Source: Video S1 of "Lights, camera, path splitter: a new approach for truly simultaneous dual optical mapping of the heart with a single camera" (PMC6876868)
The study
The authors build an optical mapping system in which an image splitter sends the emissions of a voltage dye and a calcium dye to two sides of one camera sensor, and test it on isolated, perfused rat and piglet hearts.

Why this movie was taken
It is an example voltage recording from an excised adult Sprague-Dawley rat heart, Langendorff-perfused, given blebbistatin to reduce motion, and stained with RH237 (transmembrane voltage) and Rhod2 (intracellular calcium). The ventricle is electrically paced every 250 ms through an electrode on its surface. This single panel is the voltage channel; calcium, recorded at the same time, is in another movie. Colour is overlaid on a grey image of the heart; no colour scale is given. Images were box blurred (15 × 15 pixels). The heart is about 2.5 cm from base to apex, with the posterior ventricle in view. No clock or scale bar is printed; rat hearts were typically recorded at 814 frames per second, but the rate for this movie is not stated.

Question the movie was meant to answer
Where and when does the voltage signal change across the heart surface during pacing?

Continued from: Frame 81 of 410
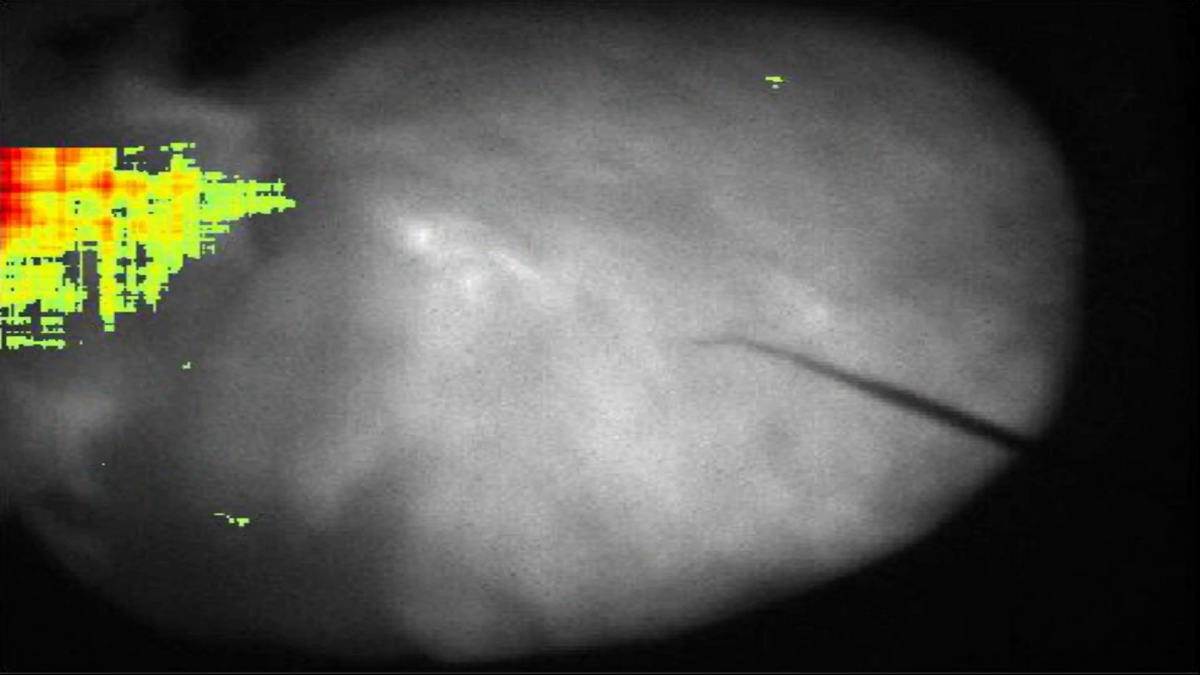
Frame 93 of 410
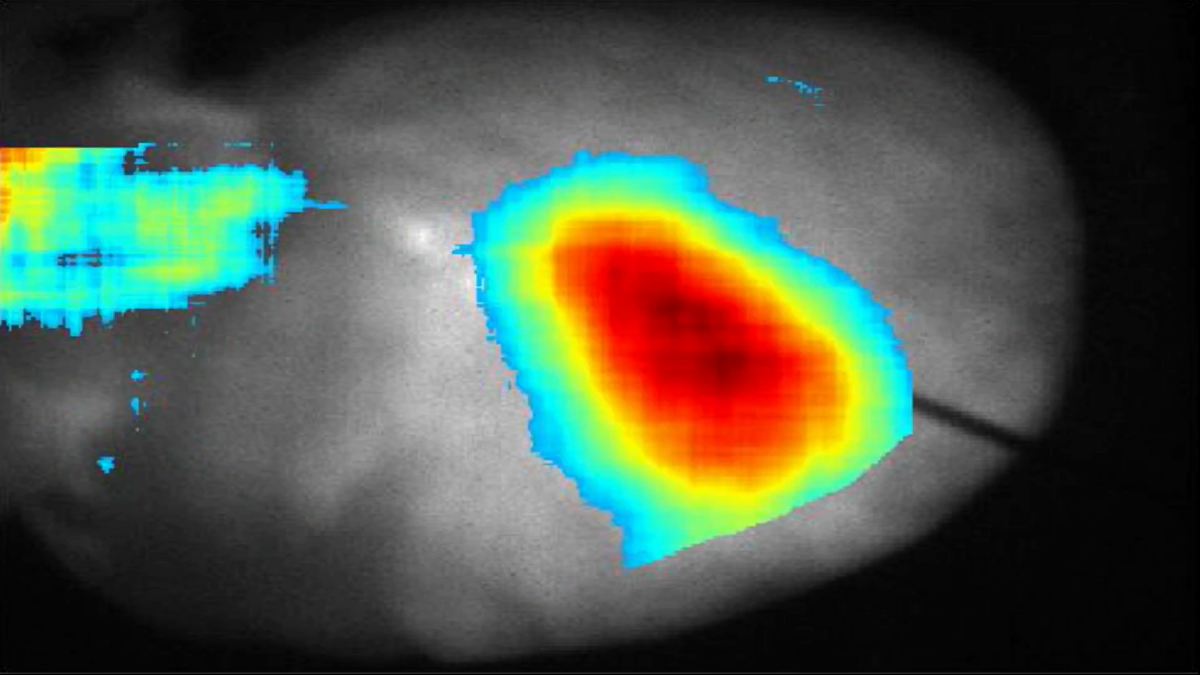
The ventricle has captured its third paced stimulus, and the action potential is now partway across the posterior wall. RH237 signal has risen in an oval around the electrode tip, where no signal preceded it, while the basal ventricle and one lateral wall are still low and probably still resting. Excitation centred on the tip shows that this beat starts in locally stimulated muscle, not by conduction from the atria.

The oval's long axis runs obliquely, at nearly the same angle as in the first beat. That repeat strengthens the case for faster conduction along surface fibres, where myocytes are longer and gap junctions concentrate at their ends, although the edge mask cuts the oval on its apical side. Beats again start about 40 frames apart, fitting one-to-one capture and roughly 6 ms per frame. Sodium channels had therefore recovered enough to support each beat.

The basal signal changed shape repeatedly without an ordered front, so I still read it as noise. An atrial rise about ten frames from now would further support backward conduction.

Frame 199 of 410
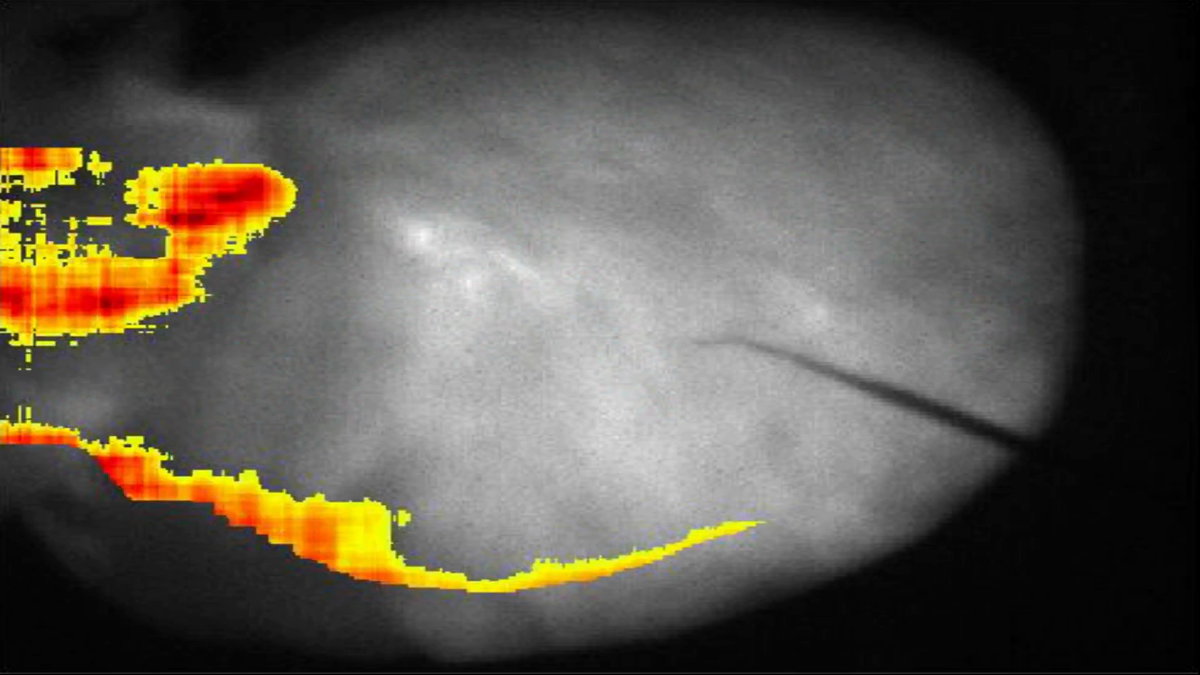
The heart has repeated the same paced cycle, and the ventricle is again at rest while the last atrial signal breaks up. The latest ventricular beat began around the electrode tip about 81 frames (two cycles) after the third, with the intervening beat also captured, so capture timing and the apparent fibre-guided spread look stable. Recovery again started in the lateral-apical wall beside the electrode, leaving the base and opposite rim until last.

Two basal signals follow. A band beside the AV junction is strongest four to five frames after capture, while the ventricle is still marked, so it is probably late basal ventricle. A separate rise then starts on the late-rim side ten frames after capture and reaches the opposite side about two frames later. The third beat and both that followed show this delay and order, as the earlier beats did, and the paired calcium recording repeats it. A fixed delay across five beats makes conduction from ventricle to atria, probably backward through the AV node, the likelier explanation; an independent sinus rhythm should drift unless its rate nearly matched pacing.

The lateral margin on the early-recovering side now carries a lengthening strip, which appears after its muscle had cleared and recruits nothing inward. It is probably motion or baseline drift magnified by rescaling, rather than a new beat.

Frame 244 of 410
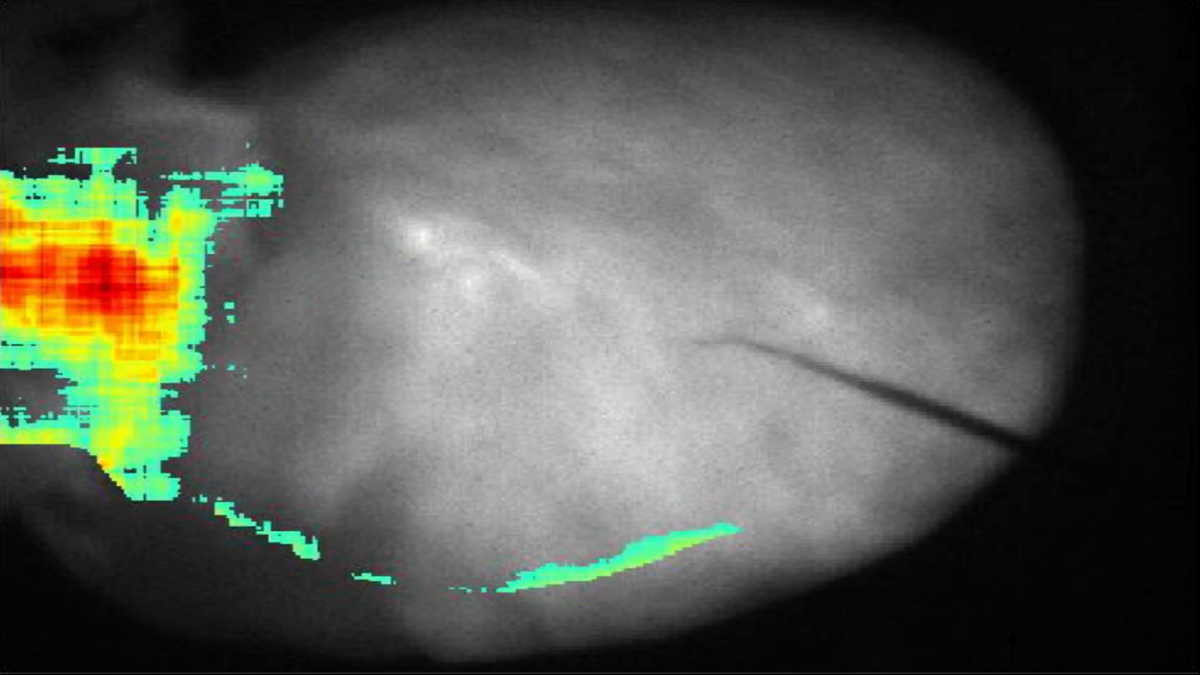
The heart has completed another paced beat and is back in ventricular diastole. An oblique oval of RH237 signal formed around the electrode tip about 121 frames, or three cycles, after the third beat, so capture and apparent fibre-guided spread remain stable. Recovery again began in the lateral-apical wall, leaving the basal ventricle and opposite rim until later.

The atria then fired. Basal signal strengthened first on the late-rim side, ten frames after capture, and its peak reached the early-recovering side about two frames later before breaking into bands. Basal signal was already present when the ventricle fired, but this ordered rise stands clear of it, and the paired calcium recording shows the same delay and order. The beat therefore adds to the case for conduction from ventricle to atria.

The banded base and the early-recovering marginal strip return late in the cycle, as they did after the previous beat, with no front entering the ventricle. Residual contraction could contribute, but the grey heart beneath the overlay is a still picture, so motion cannot be checked. Calcium signal in the basal tissue is much sparser at this phase, which makes drift in the voltage channel at least as likely, with slow atrial recovery less so.

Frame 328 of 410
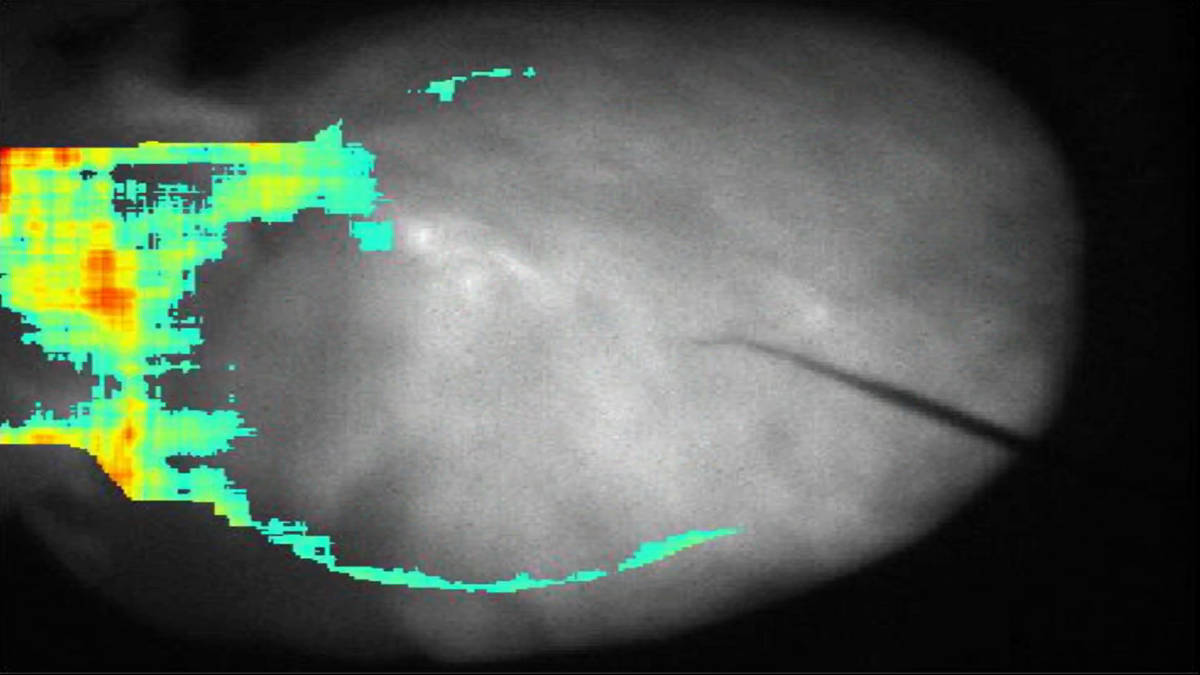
The heart keeps following the pacing electrode, and its ventricle is again in electrical diastole. The latest capture falls where expected, about five cycles after the third beat. The RH237 pattern then repeats: lowest in the lateral-apical wall beside the electrode, strongest at the far apical margin and basal ventricle. Most of the wall clears about eight frames after capture (roughly 50 ms), fitting rapid potassium-driven repolarization in rat myocytes. Muscle on the basal side of the tip was among the last to clear despite early excitation, so recovery again departs from activation order.

The atria are low as the ventricle fires. Signal beside the AV junction follows while the ventricle recovers, probably from late basal muscle. A distinct atrial rise then starts ten frames after capture on the late-rim side near the junction, and spreads to the opposite side over about two frames. This is the same delay and order as before, so the beat supports a fixed atrial route as well as a fixed delay, most simply backward AV conduction.

Later, signal extends from the base toward the bright surface streak, then retreats without exciting the wall, so motion or baseline drift there is likelier than a conducted beat. The early-recovering marginal strip is lengthening again about 30 frames after excitation and also recruits nothing.

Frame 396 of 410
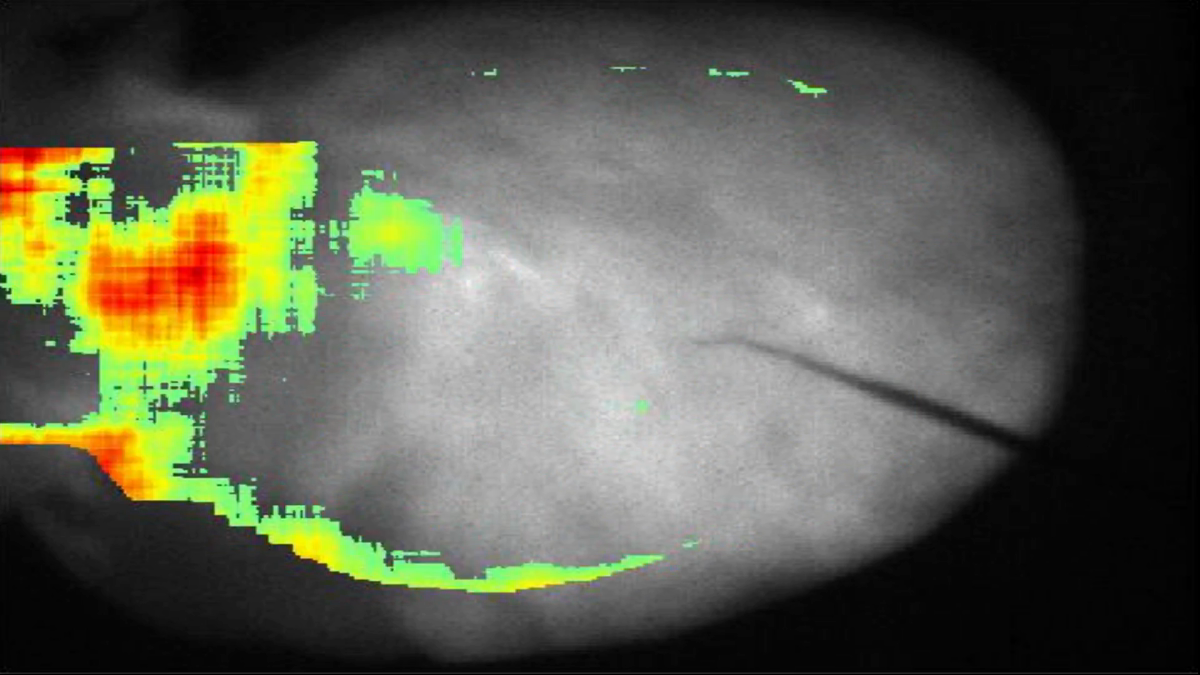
The ventricle has again captured its pacing stimulus and recovered, so pacing still controls its rhythm. RH237 signal formed around the electrode tip about seven cycles after the third beat, from a small patch beside the tip one frame earlier. Some 30 ms later, the lateral-apical wall was clearing first.

Muscle on the basal side of the tip kept a weak, flickering patch for about 30 ms more, although it was excited early. Its myocytes may have longer action potentials, perhaps from less transient outward current, but tissue shifting under the electrode or baseline drift could leave the same residue.

A band beside the AV junction was marked while the ventricle recovered, probably late basal muscle. The atria then fired ten frames after capture: signal was strongest first on the late-rim side, and the peak moved to the opposite side about two frames later. The paired calcium recording shows this sweep without the earlier band overlapping it. The delay and order match earlier beats, supporting conduction from ventricle to atria.

One cycle earlier, at a similar late delay, the opposite ventricular margin was marked instead. This switch favours motion, drift or noise over repeatable late repolarization.

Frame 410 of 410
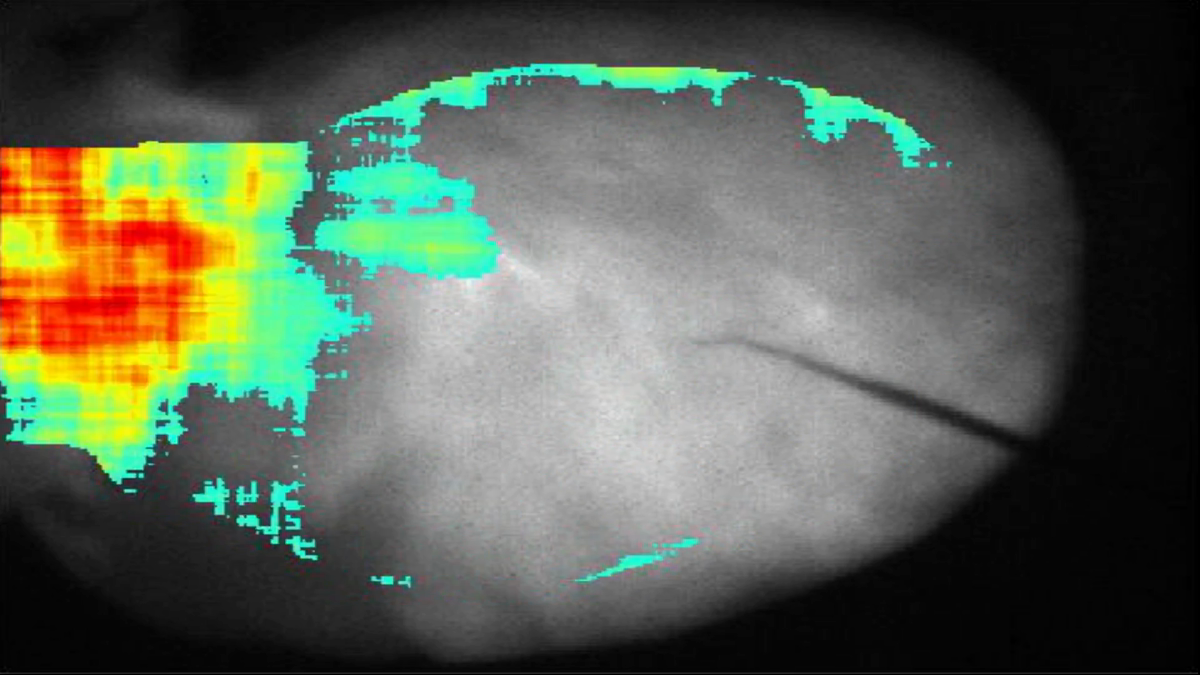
The ventricle remains in diastole as the movie ends, with no RH237 wave starting at the electrode tip or entering from the base. The last capture was about 34 frames ago and beats come about 40 frames apart, so the next stimulus is probably a few frames away. The myocytes are presumably polarized, with sodium channels again available.

Basal signal stays high throughout, its peaks shifting without an ordered front. At roughly 200 ms after ventricular excitation, it has outlasted a typical rat atrial action potential, and the paired calcium recording is nearly clear here, so it probably does not report continuing atrial depolarization. It also extends past the AV junction to the bright surface streak, shrinks back and returns, recruiting no neighbouring muscle.

One ventricular margin fades as the opposite margin gains a long strip. A sideways shift of the relaxing heart could do this, but the still grey picture cannot show it, and the near absence of matching calcium signal makes drift or noise in the voltage channel a serious alternative. The firmest results are repeated one-to-one capture with rapid spread from the electrode, and an atrial rise that followed the last beat, as earlier ones, after about ten frames.

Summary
A stimulus at the electrode tip brings nearby ventricular myocytes to threshold. Sodium current drives their upstroke, gap junctions pass excitation onward, and potassium currents probably restore rest. Ten ventricular beats begin at frames 12, 53, 93, 133, 174, 214, 254, 295, 335 and 376, on average 40.4 frames apart. If every 250 ms stimulus captured, one frame is about 6.2 ms and the movie about 2.5 s. That would match every fifth frame of an 814 frames-per-second recording.

In the first beat, RH237 signal formed an oblique oval around the tip, covered most of the ventricle in about two frames (roughly 12 ms), and had largely cleared by about 50 ms after onset. Recovery generally began in the lateral-apical wall and reached the base and opposite side later. The ventricle then rested until the next stimulus. About ten frames (60 ms) after each capture, a separate signal rose in the atrial region on the late-recovering side and reached the other side about two frames later.

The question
The movie largely answers it. The ventricular order is clear: frames 12, 13 and 93 show onset around the electrode, frame 14 near-complete activation, frame 21 late recovery, and frame 41 rest. Spread is sampled by only about two frames, so conduction speed and fine activation order are not resolved. Absolute timing rests on assumed one-to-one pacing.

The atrial delay and direction repeat in all ten beats (clearest near frames 22–25, 63–65 and 386–388) and in the paired calcium movie. An earlier signal beside the AV junction is probably late basal ventricle.

Each frame is scaled to its own maximum, so amplitudes cannot be compared between frames. Clearing below cutoff is not a measured action potential duration. The calcium map clears almost as fast as voltage, although another study of isolated rat hearts with the same two dyes measured 90% durations near 83 ms for voltage and 103 ms for calcium [PMC13608525]. Filtering or a high cutoff may shorten both displays.

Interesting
1. The atria are probably excited by the paced ventricle, backward through the AV node. The delay stays within about one frame over ten beats, so an independent sinus rhythm would need to match pacing within about 0.3%. Confidence is high for the fixed delay, moderate for the AV-node route. Varying the pacing interval, recording atrial electrograms and blocking the AV node would test it.

2. Recovery depends on more than activation order. Across beats, the lateral-apical wall cleared about 1.5 frames before the tip that fired first, and muscle on the basal side of the tip cleared late despite early excitation. Regional action potential duration could explain this. Confidence is moderate for the pattern, low for the cause. Activation-to-recovery maps from raw traces, repeated with the electrode moved, would separate these.

3. Basal voltage signal late in the cycle grows through the movie, covering over three times more area in the last cycle than in the first, while the same measure in the calcium movie falls almost to zero. Channel-specific baseline drift, perhaps from dye bleaching, is therefore likelier than slower atrial recovery; motion cannot be excluded because the grey heart is a still picture. Confidence is high for the change, moderate for drift. Ratiometric voltage imaging, raw traces and microelectrode recordings would distinguish them.

